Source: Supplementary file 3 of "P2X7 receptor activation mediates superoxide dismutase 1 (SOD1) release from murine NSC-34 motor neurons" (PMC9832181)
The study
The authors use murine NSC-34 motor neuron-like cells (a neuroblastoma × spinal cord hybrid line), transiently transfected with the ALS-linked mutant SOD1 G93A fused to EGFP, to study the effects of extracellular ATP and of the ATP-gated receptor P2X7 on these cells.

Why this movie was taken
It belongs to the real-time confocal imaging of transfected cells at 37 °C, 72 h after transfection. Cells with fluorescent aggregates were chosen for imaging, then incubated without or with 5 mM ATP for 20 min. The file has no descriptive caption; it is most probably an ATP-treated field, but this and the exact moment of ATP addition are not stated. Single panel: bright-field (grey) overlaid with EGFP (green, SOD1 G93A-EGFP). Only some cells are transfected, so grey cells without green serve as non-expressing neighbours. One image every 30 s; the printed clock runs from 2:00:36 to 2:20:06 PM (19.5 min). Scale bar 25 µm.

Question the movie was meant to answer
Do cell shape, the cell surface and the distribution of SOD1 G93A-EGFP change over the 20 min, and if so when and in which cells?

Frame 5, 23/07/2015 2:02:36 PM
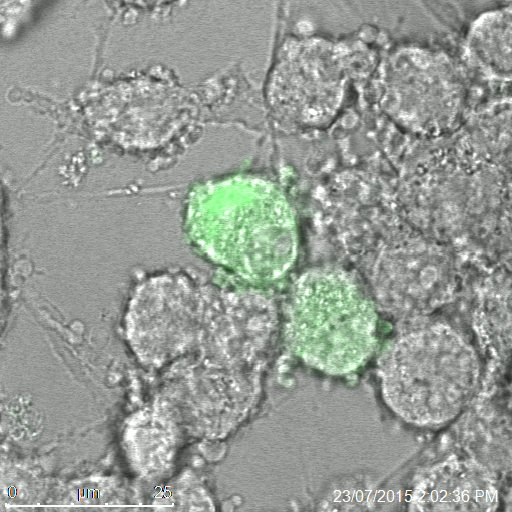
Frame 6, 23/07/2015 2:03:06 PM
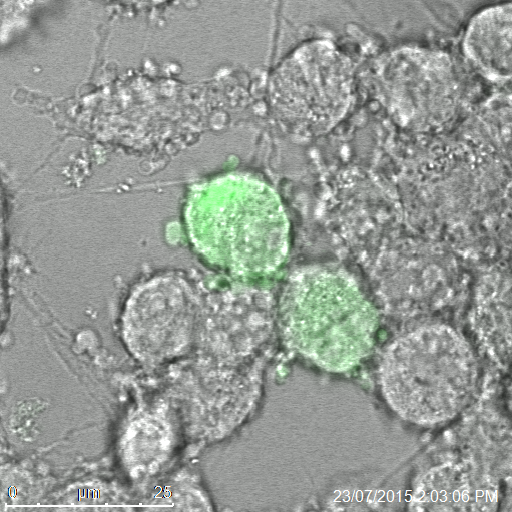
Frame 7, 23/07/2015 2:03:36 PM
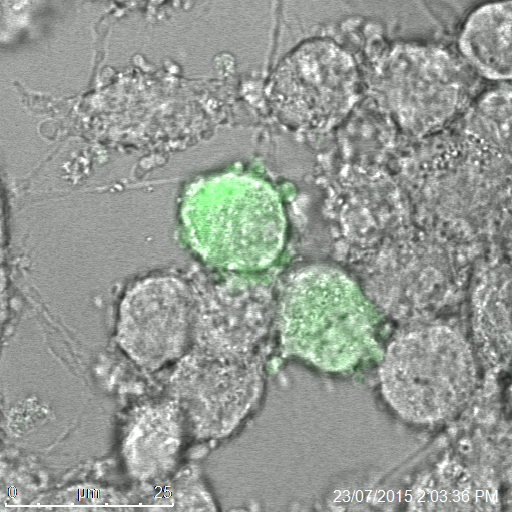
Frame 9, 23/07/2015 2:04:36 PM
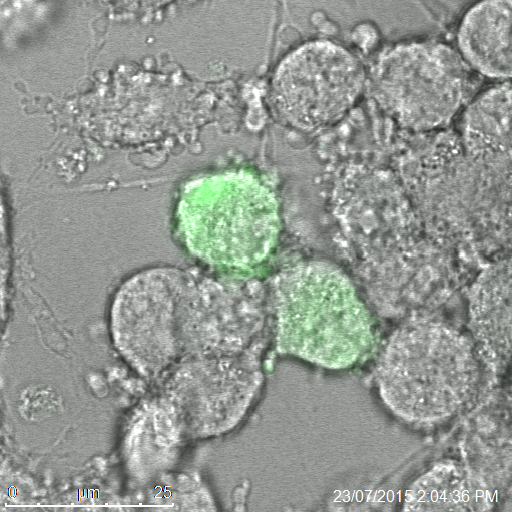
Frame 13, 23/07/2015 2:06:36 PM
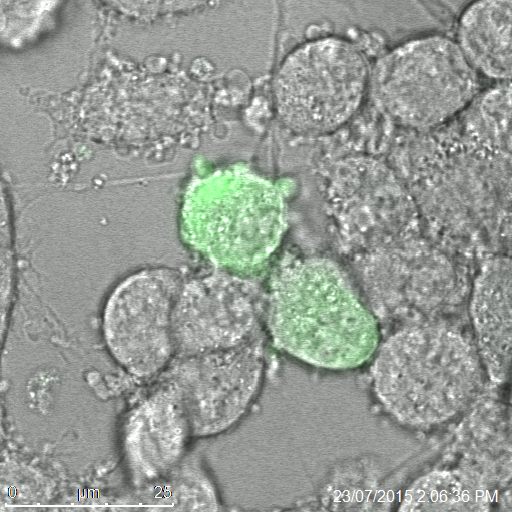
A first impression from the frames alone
Many cells recover smooth, straight contacts while two keep blebbing in the same dish. Frames: after about frame 9 the lower cluster closes its clefts and later shows smooth outlines and straight shared borders; one cluster cell becomes triangular with a taut edge reaching the contact with the lower expressing cell. The upper pair regains a broad straight junction. The spindle-shaped cell and upper expressing cell still bleb at the end. The two persistent blebbers are more isolated on open substrate or pulled away from the sheet, whereas most quiet cells retain broad contacts. Established: P2X7 shows little desensitization during sustained agonist, so recovery would not be expected from that alone if ATP persists. Inference: cell-cell contact may speed cortical recovery, or the early burst may come from a transient signal such as Ca2+ or a mechanical or divalent-ion shock. Group sizes are tiny and ATP is not documented.

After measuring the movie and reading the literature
Most ATP-treated cells stop blebbing; a few continue
In the one field filmed with ATP, five of eight measured cells calmed or largely calmed after an early burst of surface blisters, while three kept an active, blistered edge to the end; why they differ was not tested.

What was not tested comes first. There is one field, with no vehicle or blocker movie; the two other files are its separate channels. Cause and mechanism are therefore open.

Seen: cells round up and most bleb within a minute or two of the first frame, in what the supplement states is 5 mM ATP, a fact the first reader lacked. Of eight cells with a measurable free edge, five later move less and three stay active. The lower expressing cell is clearest: GFP bleb area falls from 509-694 px in frames 3-9 to 48-156 px in frames 25-40. Clefts in the cluster close and straight borders return by about frames 16-20. The spindle and upper expressing cell still bleb at the end, and a second focal plane in Fig. 5C agrees, so defocus does not make the contrast.

The original account needs narrowing. A third cell, round and at lower right, starts smooth and keeps a rough, active edge. The upper-left pair cell keeps some blebs, so complete calming holds for at most four of eight. Early motion includes contraction, and from frame 9 onward the decline is modest; the left cluster cell rebounds slightly. A whole-rim measure gives a graded series rather than two classes. The upper expressing cell's late bleb area overlaps its first two frames because its corners were pointed; visible blebs carry that case.

Contact as the cause cannot be judged. A crude score correlates with quietness (rho about -0.64, n=11), but p rises to 0.06-0.09 without the two named cells, the score misplaces at least two cells, and shared borders have less room to move. The lower-right cell has many neighbours and stays active; the left cluster cell has a long free edge and calms; the spindle continues after meeting a neighbour. The upper expressing cell began joined to the sheet and tore away while blebbing, so isolation may be a result.

The ordinary explanation is self-limited ATP blebbing of variable duration. The nearest opened paper describes ATP blebbing as transient and shows its paxillin marker subsiding within 25 min with ATP present, in osteoblasts at lower dose. Duration differs between cell lines for one ligand. Extending this to NSC-34 neighbours is inference.

Fig. 5C prints the end state, but the passages read do not discuss recovery or heterogeneity. Many fields, initial contact scored blind, vehicle, blocker, late fresh ATP and calcium imaging would decide.

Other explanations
1. Contact speeds recovery (about 10% as a cause). Decisive tests (many fields, initial contact scored blind, contact manipulated) cannot be run. For: free edges of cluster cells are quiet; a hand-fitted ellipse contact score correlates with late motion, rho -0.64 to -0.66, p about 0.03, n=11. Against: without the two named cells rho is -0.60 to -0.64 and p 0.06-0.09 (n=9); the score gives 0 for the upper-left pair cell, which visibly touches its partner, and too little for the lower-right cell; shared borders have less room to move, which biases the score toward the hypothesis; a texture-based score gave no relation (rho 0.12), but that score was invalid. Exceptions: the lower-right cell has neighbours along much of its edge and stays active; the left cluster cell has a long free edge and calms; the spindle blebs on after meeting a cell at about frame 31. 
2. Reverse causation: strong contraction sustains blebs and breaks contact (about 15%). For: the upper expressing cell touched the sheet in frame 1 and separated by frames 5-9 while blebbing. Against: the spindle had little contact from the start. 
3. ATP breakdown or uneven mixing (about 10%): could cause a general decline; ATP was not measured. Against: cells in one shared bath differ. 
4. Addition or divalent shock (about 5-10%): no vehicle movie; persistent blebbers argue against a purely momentary shock. 
5. Transgene expression: not sufficient, as one expressing cell calms and one does not (n=2), and two persistent cells show no evident GFP. 
6. Focus artefact for the main contrast: under 5%. 
Causes can combine.

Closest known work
Nearest: PMC3460167 (opened): 100 uM ATP on osteoblasts; states that high ATP causes transient, reversible blebbing in several cell types, and shows paxillin clusters in protrusions self-limiting within 25 min despite ongoing ATP. Same: self-limited surface response under sustained ATP. What is left here: NSC-34 cells, 5 mM ATP, and neighbours of unequal duration in one field. 
PMC4544565 (opened): same group, transient vinculin clusters; cites reversible ATP blebbing. 
PMC3179504 (opened): substance P blebs last minutes in U373MG and hours in HEK293-NK1R; other receptor, compares lines not neighbours. 
PMC9016622 (opened): gentle contact compression by a press suppresses blebbing in MDA-MB-231, with a Ca2+ rise; not cell-cell contact. 
PMC6247771 (opened): P2X7 blebbing in HEK293T-P2X7 and none in human microglia; passages read give no recovery or contact data. 
PMC10329692 (abstract in search only): SH-SY5Y cells can recover from blebbing after temporary ethanol.

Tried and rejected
Texture-based free-perimeter score (rho 0.12): invalid, because blebs count as texture. Ellipse contact score: reported, not trusted. Whole-field motion decline: cannot separate cells. Phase-correlation and red-channel differences on the fluorescence file: meaningless, no red cell signal. GFP bleb area of the upper expressing cell as sole proof of persistence: rejected because late values overlap the frame 1-2 values. GFP area uses a fixed threshold, so dimming could affect it slightly; the bright-field measure does not depend on GFP.

